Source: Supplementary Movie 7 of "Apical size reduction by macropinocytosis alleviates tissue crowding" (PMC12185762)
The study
The authors film the apical surface of the embryonic epidermis in live, anaesthetised Xenopus embryos, and ask how mechanical conditions relate to actin ruffling and macropinocytosis (uptake of outside fluid into large vesicles).

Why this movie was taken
It accompanies drug tests of membrane tension and mechanosensing. Embryos express Lifeact-FP (cyan, actin) and are bathed in medium containing fluorescent dextran (red, 70 kDa), which marks the outside fluid. Five labelled panels, left to right: GsMTx4 (inhibits Trp and Piezo channels), NaDeoxy (sodium deoxycholate, a detergent used to lower membrane tension), DMSO (control), Cyclodextrin (methyl-β-cyclodextrin, removes cholesterol, used to raise membrane tension) and Yoda1 (activates Piezo1). The upper row appears to be the surface view and the lower strip a side view in z, with the medium on top. Confocal, one frame every 2 min, 0 to 20 min on the printed clock. Scale bar length not stated.

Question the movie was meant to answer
Under each treatment, what do surface actin and the dextran do over time, and do the treatments differ?

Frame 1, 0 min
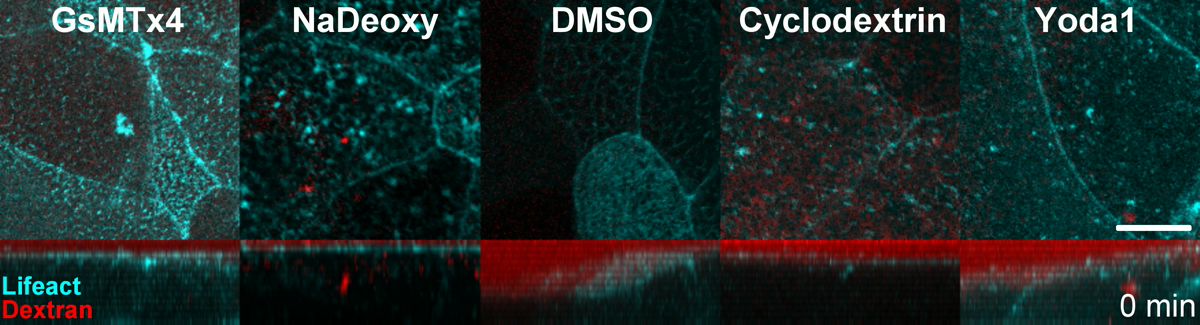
The outer epidermis of the Xenopus embryo is a sheet of cells sealed by junctions, each facing the medium with an apical membrane backed by a thin actin cortex. That cortex normally resists deformation. Where actin polymerises locally, the membrane can rise into ruffles that fold over and close, trapping medium in a macropinosome. Lifeact reports the actin, and because 70 kDa dextran should not cross membranes, dextran beneath the surface suggests fluid uptake. The drugs probe whether membrane tension and mechanosensitive channels such as Piezo1 control this behaviour.

At 0 min the epithelium is intact in all panels, with actin-lined junctions and dextran above the apical actin; where the surface slopes, under DMSO and Yoda1, the projected side view overlays medium and cortex. The DMSO cells look quiet, with a fine apical meshwork; one small cell carries denser Lifeact, from higher expression or perhaps a different cell type. One GsMTx4 cell has a compact actin cluster and one Yoda1 cell a smaller hook-shaped focus. In an untreated embryo from the same study, such a focus came before a ruffle. NaDeoxy cells carry many actin puncta and a few dextran spots, one well below the surface, so uptake has probably already occurred. Yoda1 also shows a deep dextran spot. Cyclodextrin cells have scattered actin puncta and patchy dextran in the surface view, which may be medium or dextran stuck to the membrane rather than vesicles. One frame cannot separate drug effects from differences between embryos.

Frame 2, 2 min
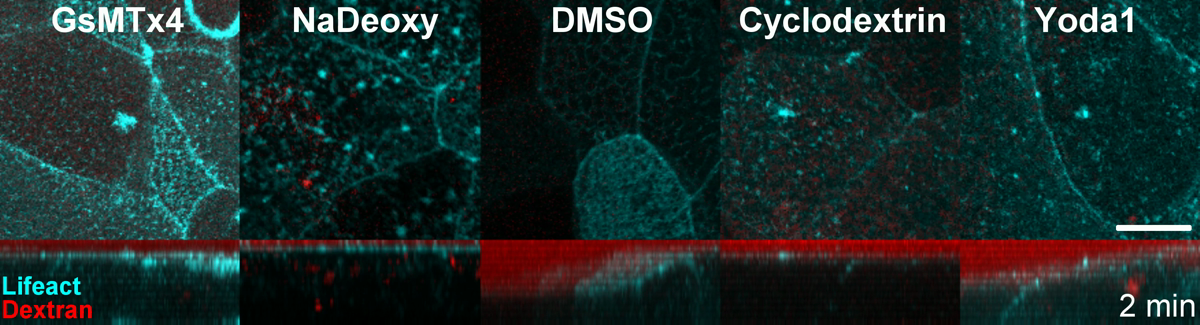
Actin in the treated epithelia turns over within two minutes, while the DMSO cells keep the same quiet apical meshwork and junctions. The compact actin cluster under GsMTx4 persists with an altered outline, so it is a sustained site of assembly, and the small Yoda1 focus persists and enlarges. In an untreated embryo from the same study a similar focus lasted about five minutes before it spread and a ruffle formed, so these may be ruffle precursors. A thick, curved actin band has also appeared at the edge of the GsMTx4 field, and the side view shows stronger, deeper actin there. Its arc fits part of a circular ruffle, but the rim of a neighbouring cell entering view is not excluded.

Cyclodextrin cells now show a brighter compact patch, so local actin assembly is not absent under either drug. No dextran-filled cup is visible there. Under NaDeoxy the puncta rearrange; one surface-view dextran spot is gone, another remains, and several lie below the cortex, probably vesicles moving through the cytoplasm. Cyclodextrin's patchy dextran has faded, which fits surface-associated medium or a slight focal change better than stable vesicles.

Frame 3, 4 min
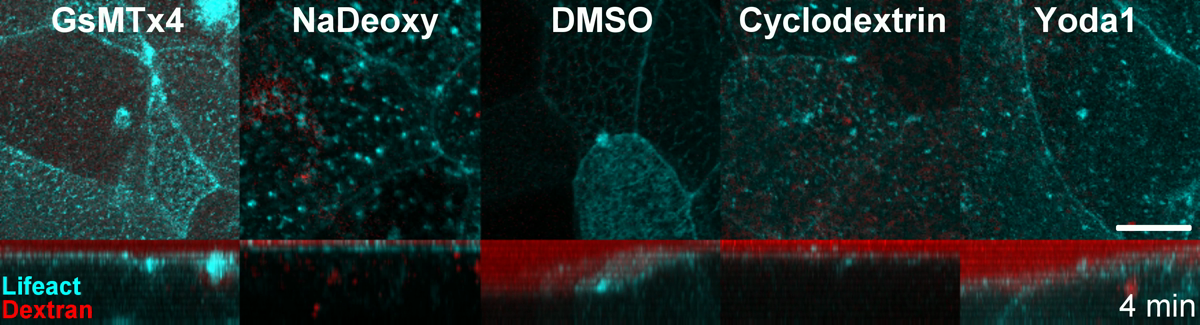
Cells under GsMTx4 now carry the clearest sign of a cup. The curved actin band at the field's edge has condensed into a dense mass within two minutes, and the side view shows a dim bowl of dextran extending beneath it, well below the neighbouring cortex. That favours a closing ruffle that holds medium over the neighbouring-cell rim I allowed earlier. The pocket could still be open, so sealing is unproven. In the adjacent cell the compact actin cluster has shrunk to a small focus with a dim centre and no dextran, so it need not be a cup. Actin also strengthens at a nearby cell vertex.

The Yoda1 focus persists, little changed, while the cyclodextrin patch has largely dispersed; neither gave a visible cup. NaDeoxy cells still rearrange their puncta and keep dextran spots beneath the cortex; their fainter junctions may reflect a focal shift. The DMSO epithelium is not wholly inert: the boundary of the Lifeact-rich cell gains an actin focus at its tip, probably at a junction, without obvious dextran uptake.

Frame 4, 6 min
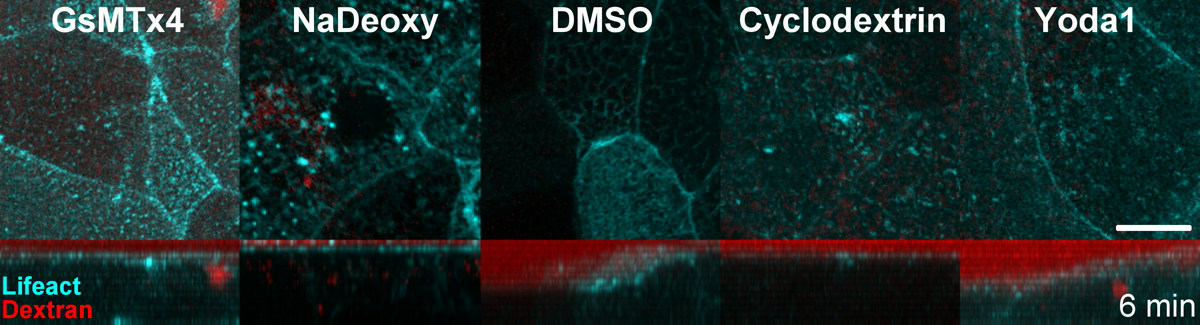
The GsMTx4-treated epithelium now appears to complete a macropinocytic uptake. Where dense actin overlay a dim dextran bowl at 4 min, the side view shows a compact, brighter dextran body under the cortex with little Lifeact around it, and dextran also appears at that edge of the surface view. The cup probably closed, trapped medium and shed its actin within two minutes, though closure itself fell between frames. The compact focus in the adjacent cell has broken into faint puncta without visible dextran, and the Yoda1 focus has dispersed too. In an untreated embryo from the same study a focus dispersed like this just before a ruffle assembled around it, so dispersal need not mean failure.

In NaDeoxy, a rounded area has lost Lifeact and its puncta, while junctional actin looks stronger. Lacking dextran, it is unlikely to be a filled macropinosome; local cortical loss or membrane leaving the focal plane could explain it.

Cyclodextrin cells assemble another compact patch without clear uptake. Yoda1 keeps its deep dextran spot. In DMSO the focus has spread along the boundary of the Lifeact-rich cell, and the dim neighbour's apical meshwork has thickened beside it, so actin is reorganising across a wider apical patch and not only at the junction.

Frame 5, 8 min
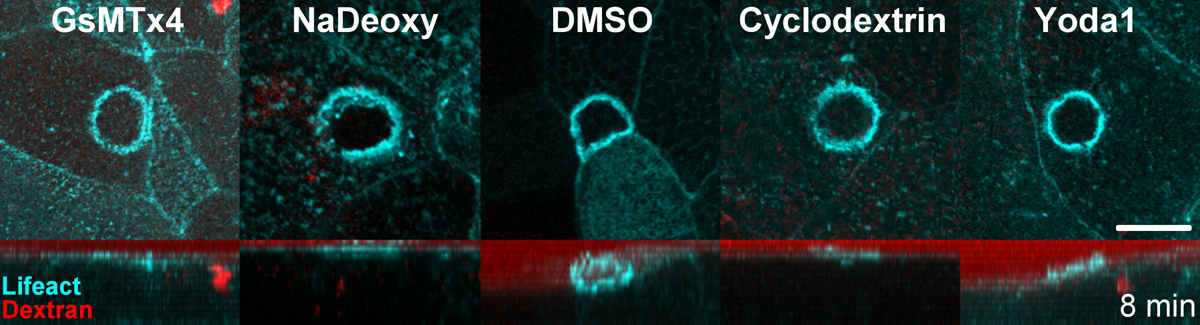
Epithelial cells in all five conditions have now built a large actin ring at the apical surface within one two-minute interval, probably circular ruffles rising to form macropinocytic cups. None of these drugs blocks that step here. The shared timing and central position probably reflect how the authors aligned the movies, not synchrony between embryos.

The rings form where actin was already reorganising. The GsMTx4 ring is centred almost exactly on the focus that dispersed by 6 min, and the Yoda1 and cyclodextrin rings enclose the sites of their earlier patches. The thick, ragged, incomplete NaDeoxy ring surrounds the area that lost Lifeact at 6 min. The DMSO ring uses the boundary with the Lifeact-rich cell as one side, where its focus had spread. In an untreated embryo from the same study, a focus likewise dispersed and a ring appeared about two minutes later, so an actin focus is probably a ruffle's first stage.

In side view the rings still lie along the apical surface. The DMSO ring looks like a loop enclosing dextran because its sloping surface is projected, so it gives no evidence of a deep pocket yet. A wound-repair ring could look similar; dextran capture at closure would favour uptake. The earlier dextran body under GsMTx4 persists and has brightened.

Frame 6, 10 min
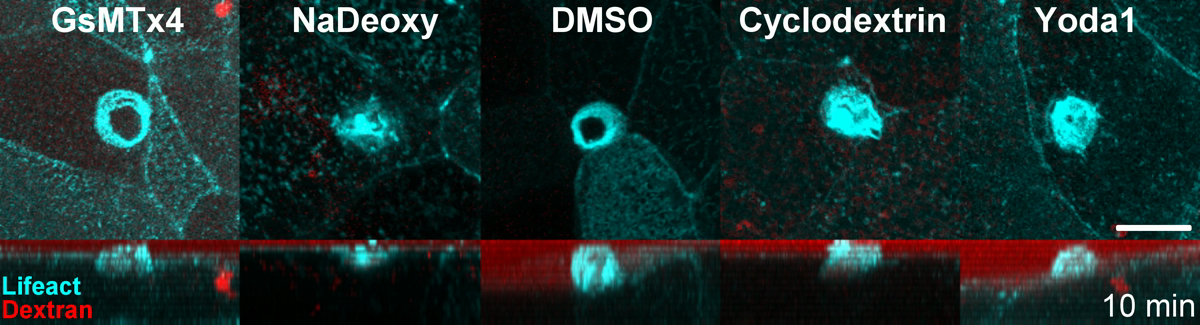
The epithelial cells are now closing their circular ruffles, at different stages two minutes after the rings appeared. Under GsMTx4 and DMSO a thick actin wall surrounds an opening narrowed by about 40%, whereas cyclodextrin and Yoda1 cells have filled the interior with folded actin. The GsMTx4, DMSO and Yoda1 outer edges shrink only 13-19% while total Lifeact rises, so the ruffle probably grows and folds inward through new actin assembly as well as tightening. Contraction may help: in an untreated embryo of the same study, active myosin II lines such a ring and stays after actin fades.

In side view, actin now rises into the medium in all five conditions, favouring raised cups over flat wound-repair rings. The DMSO ring has rounded away from the boundary it followed and stands as a tall wall above the sloping cortex. Yoda1 forms a dome on the surface, while GsMTx4, cyclodextrin and NaDeoxy actin also reaches below it, with faint dextran in the sunken part.

NaDeoxy's ring has collapsed furthest, into a ragged but fairly deep mass without an opening. It may be closing unevenly. The faint dextran is probably medium in pockets that could still be open, so no new uptake is proven, and single examples cannot rank the drugs.

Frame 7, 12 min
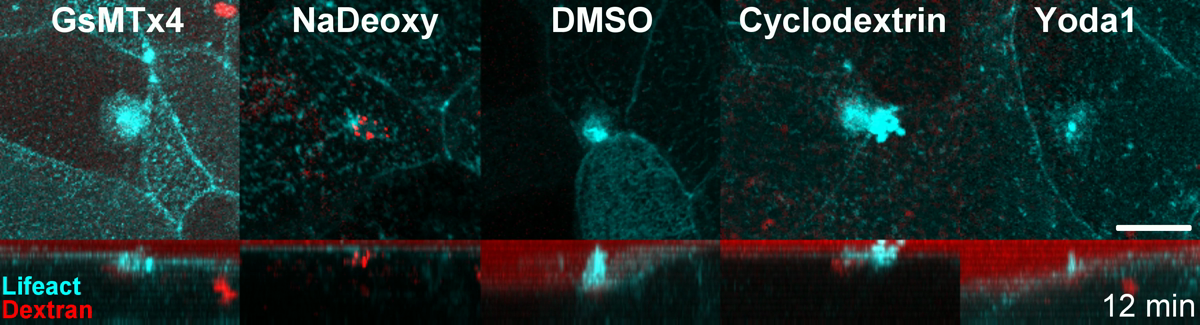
The epithelial cells are now dismantling the actin of their closed or collapsed cups, and the clearest new fluid capture is under NaDeoxy. There Lifeact has almost gone, leaving a cluster of small dextran spots at the same site and just below the cortex in side view. The cup probably closed unevenly and pinched off several small vesicles, though dextran held in still-open folds is not excluded.

Under GsMTx4 the opening has vanished, leaving a diffuse actin patch with a dim dextran body beneath it. DMSO keeps a compact focus that stands up as a narrow actin column in the medium, with faint dextran now just below its base. Both have probably trapped fluid under the last actin, although sealing is not shown. Yoda1 is reduced to a dot, a faint halo and a thin spike above the surface, as expected of a cup's last apical remnant, and shows no distinct new dextran, so closure without lasting capture remains possible there.

Cyclodextrin cells retain the most actin, as bright lobes projecting into the medium beside a fading patch. Dextran already lies below the cortex under that patch, so fluid entry here is not behind GsMTx4 or DMSO even though the ruffle is still folding.

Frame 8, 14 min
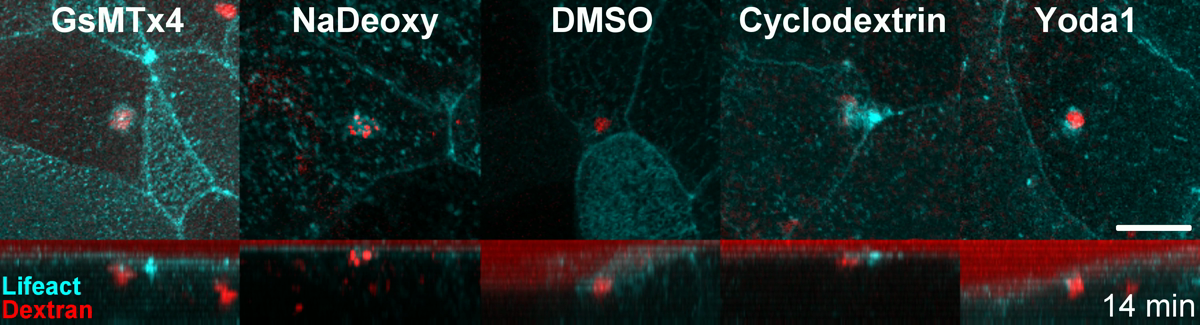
Epithelial cells in all five conditions now hold dextran beneath the cortex at their ruffle sites, so the cups have probably closed and delivered medium as macropinosomes. Yoda1 changes most: its actin spike has gone and a bright, compact dextran body lies at its base, which weakens the possibility of closure without capture. Under GsMTx4 and DMSO the dim dextran seen beneath the actin has brightened into compact bodies as the patch and column disappeared, with a thin Lifeact halo left under GsMTx4 and Yoda1. Dense actin may have masked some of this dextran earlier, so the moment of sealing is unknown.

NaDeoxy keeps its cluster of separate spots just below the cortex, now packed a little closer, which supports fragmented uptake into several small vesicles, though very shallow ones could still be open.

Cyclodextrin cells have withdrawn their projecting lobes, leaving an actin focus where cell boundaries meet. The dextran beneath the fading patch beside it is brighter but still irregular and shallow. Its actin is clearing more slowly than elsewhere, though its fluid entered no later. Every treatment here permits uptake; rates cannot be compared from single events.

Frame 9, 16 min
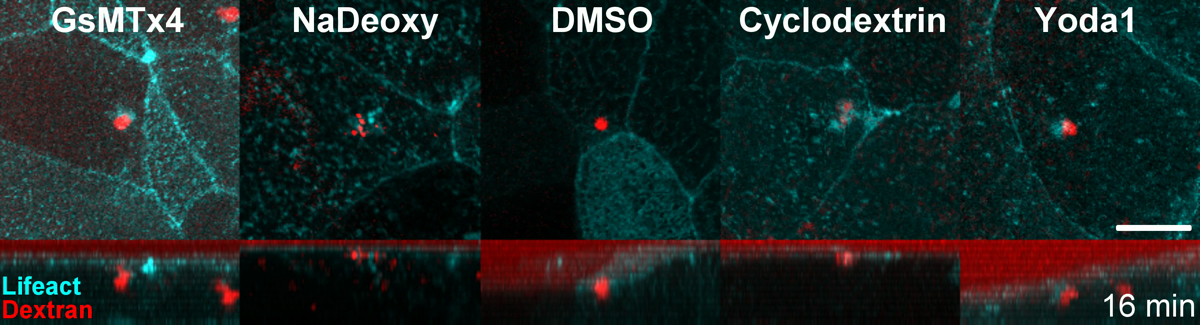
The epithelial cells are now shedding the last ruffle actin, and some move their new macropinosomes away from the cortex, most clearly under Yoda1. The Yoda1 body, which touched the apical actin at 14 min, now lies beneath it, smaller in outline, with its Lifeact halo reduced to a patch on one side. GsMTx4's vesicle has also moved slightly deeper and become more compact, and its halo is lopsided. DMSO's dextran is rounder and brighter but stays at the same depth. Deeper dextran separated from the medium strengthens the case for sealed vesicles. One-sided actin could be the remnant of the cup or actin pushing the vesicle; these frames cannot distinguish them.

Cyclodextrin cells have dispersed most of the dense actin where their boundaries meet, and dextran stands out more clearly beside it. It remains just under the cortex, so this vesicle's inward movement appears to lag. NaDeoxy's spots stay separate and shallow but continue to draw closer together.

The smaller outlines under GsMTx4 and Yoda1 may mean fluid loss: macrophage macropinosomes carrying this size of dextran shrink within minutes and concentrate it (PMC9203271). Brightening alone cannot show that here, since focus and lost actin overlap also affect it.

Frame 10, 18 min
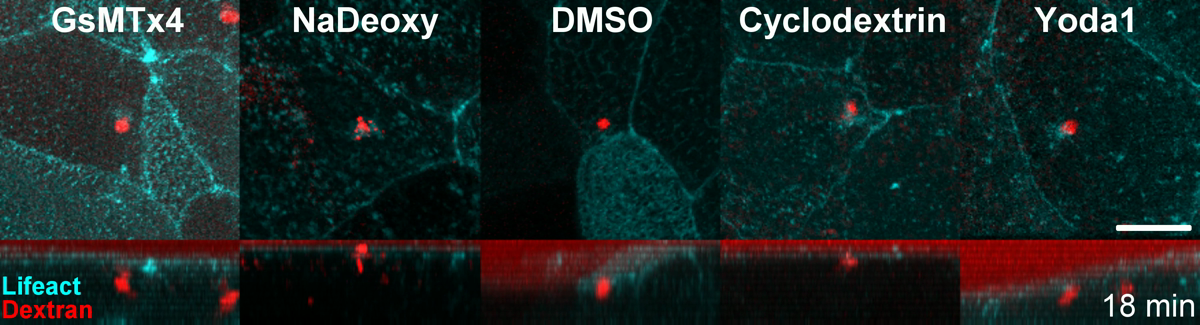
The new macropinosomes are losing the last of their actin while keeping their fluid, which is the expected step from a closing cup to a free vesicle. Under GsMTx4 and Yoda1 the one-sided Lifeact has faded to a trace, yet each dextran body remains compact and below the cortex. The Yoda1 vesicle holds its depth and GsMTx4's sinks only slightly, so a remnant of the cup explains the actin better than sustained pushing, though a brief push is possible. The DMSO vesicle stays round at the same depth.

Under NaDeoxy the spots that had been drawing together have gathered into a brighter, irregular cluster, and dextran now extends deeper from the cortex. Vesicles may be fusing or only crowding together; a few remain distinct.

Cyclodextrin cells have condensed their patchy dextran into a more compact body, still shallow and with some actin beside it, while actin at the nearby boundaries thins to junctional lines. This vesicle is still the slowest to compact and lose its actin, but one event cannot show a drug effect.

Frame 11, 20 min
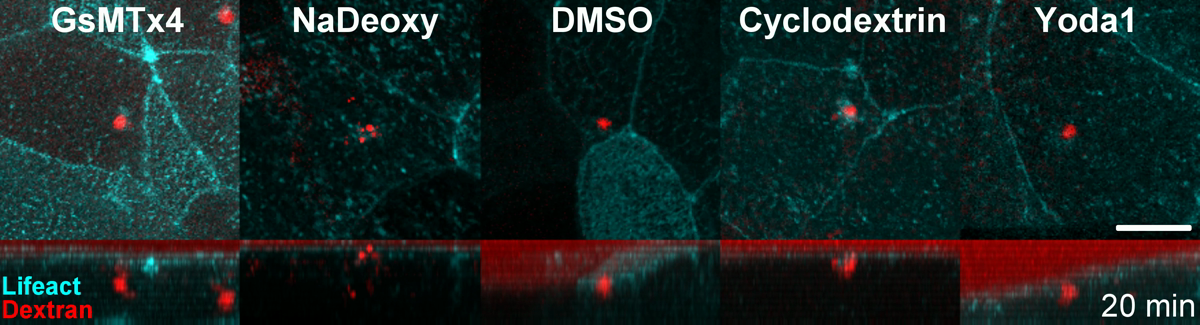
The epidermal cells end the movie holding ingested medium as discrete vesicles, now largely free of actin. The Yoda1 macropinosome has lost its last Lifeact trace and stays round and deep, and the DMSO vesicle keeps its place. Under GsMTx4 both vesicles remain, and the older one, from the uptake at the field's edge, now lies well below its depth at 6 min while nearby cortex stayed level. So the fluid is retained and can be carried inward after the cup's actin is gone. The GsMTx4 and Yoda1 outlines are roughly half their area at 14 min, consistent with macropinosomes losing water, although focus could contribute.

NaDeoxy's irregular cluster has loosened into several small, distinct spots near the cortex, which favours the crowding I allowed over complete fusion at 18 min. A deeper pair lies well to one side of it and could be older vesicles, which this cell has held since 0 min, rather than part of this uptake.

Cyclodextrin cells now hold a larger dextran body extending below the cortex, still partly ringed by Lifeact, so actin removal remains slowest here.

Across 20 minutes, every condition progressed from actin ring to internal dextran, with differences in closure, fragmentation and timing. None of these treatments abolished uptake, but single selected events cannot show whether tension or Piezo1 changes its frequency.

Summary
The outer epidermis of the Xenopus embryo faces the medium with apical membranes backed by actin cortex. Local actin assembly can raise this membrane into a circular ruffle that closes around medium and leaves a macropinosome. At 0 min the sheets were intact, and deep dextran under NaDeoxy and Yoda1 suggested earlier uptake. Under GsMTx4, an actin band appeared at the field's edge at 2 min, condensed over a dim dextran bowl by 4 min and gave way to a compact internal dextran body by 6 min. Compact actin foci under GsMTx4 and Yoda1 dispersed by 6 min, and by 8 min a large actin ring had formed in every condition, around or beside earlier actin changes. The shared timing probably reflects alignment of the clips. At 10 min the rings rose into the medium while narrowing or filling with folded actin, and NaDeoxy's had become a ragged mass. By 12 min actin was disassembling and dextran lay below the cortex in every condition except Yoda1, which followed by 14 min. By 20 min most vesicles were nearly free of actin, while cyclodextrin's still had a partial Lifeact rim.

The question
The movie answers this partly. Under all five treatments, surface actin formed a ruffle (8–10 min), then cleared as dextran appeared below the cortex (12–20 min), so none of these drugs abolished uptake. The central GsMTx4, DMSO and Yoda1 ruffles each left one compact vesicle. NaDeoxy differed, with a ragged ruffle at 10 min and several small dextran spots from 12 to 20 min. In an untreated embryo of the same study, dextran also first appeared as small spots, but these became one body within about two minutes. Cyclodextrin's dextran entered by 12 min, no later than DMSO's, but stayed shallow at 16 min and kept actin at 20 min. With one aligned event per condition, plus a second under GsMTx4, these differences could be chance. Ruffle frequency was not sampled and tension was not measured, so any effect of tension or Piezo1 on how often cells ruffle remains unanswered. In A431 cancer cells, Yoda1 inhibits growth-factor-induced ruffling and macropinocytosis (PMC9012786), so a lower frequency here would not conflict with the single completed event.

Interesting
First, the dextran bodies were about a quarter as wide as the rings that preceded them (8 versus 16 min), and the GsMTx4 and Yoda1 bodies lost about half their outlined area from 14 to 20 min. Cells may fold much of the ruffle away or expel medium before sealing, then draw water from the vesicle, as macrophages do (PMC9203271). The size difference is clear, its cause a guess; fast volumetric imaging with a membrane marker and unsaturated dextran would measure both.

Second, an actin focus may mark where a ruffle will form. The GsMTx4 focus (0–4 min) lay at the centre of the later ring, and the Yoda1 focus inside its ring; an untreated embryo of the same study showed the same order at one-minute steps. Under NaDeoxy, Lifeact instead cleared from a rounded area at 6 min that the ring then surrounded. Confidence is moderate for the focus and low for the clearing, since membrane leaving focus could look similar; co-imaging membrane, myosin and actin over many events would test both.

Third, the DMSO ring followed a cell boundary, the GsMTx4 ring touched one, and cyclodextrin's formed near a vertex. Junctions may favour ruffling, or a large ring may simply expand until it meets one; the Yoda1 and NaDeoxy rings lay clear of the nearest boundary. Confidence is low; mapping many ruffles against junction markers and randomised positions would test it.

